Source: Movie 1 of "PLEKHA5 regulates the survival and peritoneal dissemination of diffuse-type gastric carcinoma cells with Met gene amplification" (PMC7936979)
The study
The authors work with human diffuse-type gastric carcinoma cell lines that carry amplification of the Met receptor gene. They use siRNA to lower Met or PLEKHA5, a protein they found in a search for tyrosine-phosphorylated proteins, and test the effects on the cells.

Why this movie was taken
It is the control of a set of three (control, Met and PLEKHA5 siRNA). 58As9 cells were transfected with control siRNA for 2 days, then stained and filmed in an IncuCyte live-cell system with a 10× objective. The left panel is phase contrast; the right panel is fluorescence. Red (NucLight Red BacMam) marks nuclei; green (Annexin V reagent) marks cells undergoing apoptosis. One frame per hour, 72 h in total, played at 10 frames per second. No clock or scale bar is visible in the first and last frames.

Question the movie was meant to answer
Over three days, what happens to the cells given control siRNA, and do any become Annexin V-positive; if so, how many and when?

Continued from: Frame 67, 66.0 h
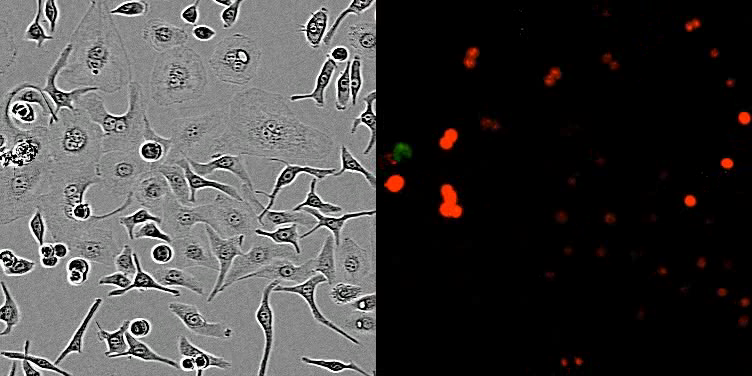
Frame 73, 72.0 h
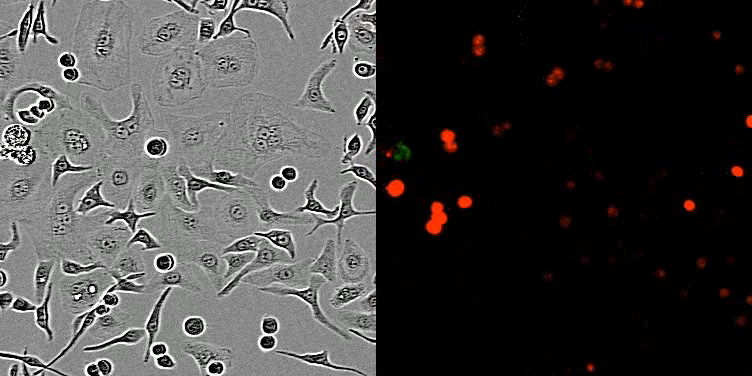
The control culture ends three days still dividing, with one clearly Annexin V-positive body. Division is fast: a round cell at upper right became two by 71 h, and both daughters were elongated by 72 h. A spindle-shaped cell right of center became two round cells within the last hour, and a round cell below it also divided.

Two unlabelled central cells contrast with this. One has stayed a smooth sphere since 59 h and the other since 64 h, thirteen and eight hours, beside cells that round and divide within about an hour. They are probably arrested in mitosis, as when the spindle checkpoint stays active, though a poorly attached interphase cell could look similar. Both remain Annexin V-negative.

The small sister on the flat multinucleate cell is alive: by 71 h it moved off as a round cell carrying one bright nucleus, and by 72 h it had spread, leaving three nuclei behind.

The Annexin V-positive corpse persists uncleared, its signal down to little more than half its 62 h peak. A swollen, granular body that appeared beside it at 70 h lacks that label, so Annexin V may undercount death. Several dark round bodies now lie more openly under the curved cell, weakening the case for engulfment.

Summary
These Met-amplified carcinoma cells behave as a proliferating, motile population in which cytokinesis is unreliable. About twenty mostly rounded, scattered cells at 0 h became about 45 by 25 h and roughly 90–100 by 72 h, through division plus some entry over the edges. Cells crawled, spread, rounded in mitosis (about an hour for most single-nucleus cells, one to four hours for binucleate ones) and usually separated.

Some daughters instead appeared to re-fuse, probably through uncut bridges (17–22, 53–56 and 59–62 h). Binucleate cells stayed viable, moved and re-entered mitosis. Several then divided abnormally (37–49 h), and one bright cell produced four daughters by 55–56 h, at least three of which remained separate at 66 h. Broad, flat cells, some multinucleate, became prominent by 72 h, and two central cells stayed round for eight and thirteen hours without dividing.

Death was rare. A small immobile cell broke down into a granular remnant at 16–20 h, and a flat cell collapsed into blebs with a fragmented nucleus between 40 and 41 h, both without clear Annexin V; one cell at the left edge became positive at 60–62 h. Sustained Met signalling could support this growth and survival, but the movie measures neither Met nor PLEKHA5.

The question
Control cells mostly survive, move and multiply over three days. One body becomes clearly Annexin V-positive: faintly at 60 h, clearly by 61–62 h, and still at 72 h with a little over half its peak signal. No hourly frame before 60 h shows a clear positive cell, although background haze at left in the first 15 h or so could hide a weak one. In the Met and PLEKHA5 siRNA fields, by contrast, two or more Annexin V-positive bodies are present from the first frame onward.

The movie answers the question clearly for Annexin V-positive cells in this field, but only partly for total death. The remnant from 16–20 h, the fragmenting cell at 41 h and a swollen granular body at 70–72 h lacked clear signal, and cells could leave or detach. One field per condition gives no reliable rate.

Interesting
1. Failed cytokinesis feeds multipolar division. In two lineages followed hour by hour, daughters that merged at 17–18 h and at 22 h stayed binucleate, re-entered mitosis about 20 and 30 h later, and made four nuclei in two cells and four separate cells. The same sequence is known in other human cells (PMC4891019). I am fairly confident of the sequence; centrosomes and aneuploidy are inferred. Strongly labelled cells are easiest to follow, so BacMam load, transfection or detection could bias this. Film untreated cells with membrane, tubulin and centrosome markers, then measure chromosome numbers.

2. Some death escapes Annexin V. At least two cells broke down unlabelled, perhaps because of weak staining, brief exposure or another death mode. I am moderately confident they died. Add caspase-3/7 and membrane-permeability dyes, with a staurosporine positive control.

3. Two long-rounded cells may be arrested in mitosis, moderately likely given that neighbours divide within about an hour. A tubulin or chromatin marker in those cells would decide.

4. Round bodies beneath or inside the curved left-hand cell could be engulfed cells or overlying neighbours. Confidence in engulfment is low, because by 72 h they lay more openly. Confocal imaging with membrane and lysosome markers would distinguish these.

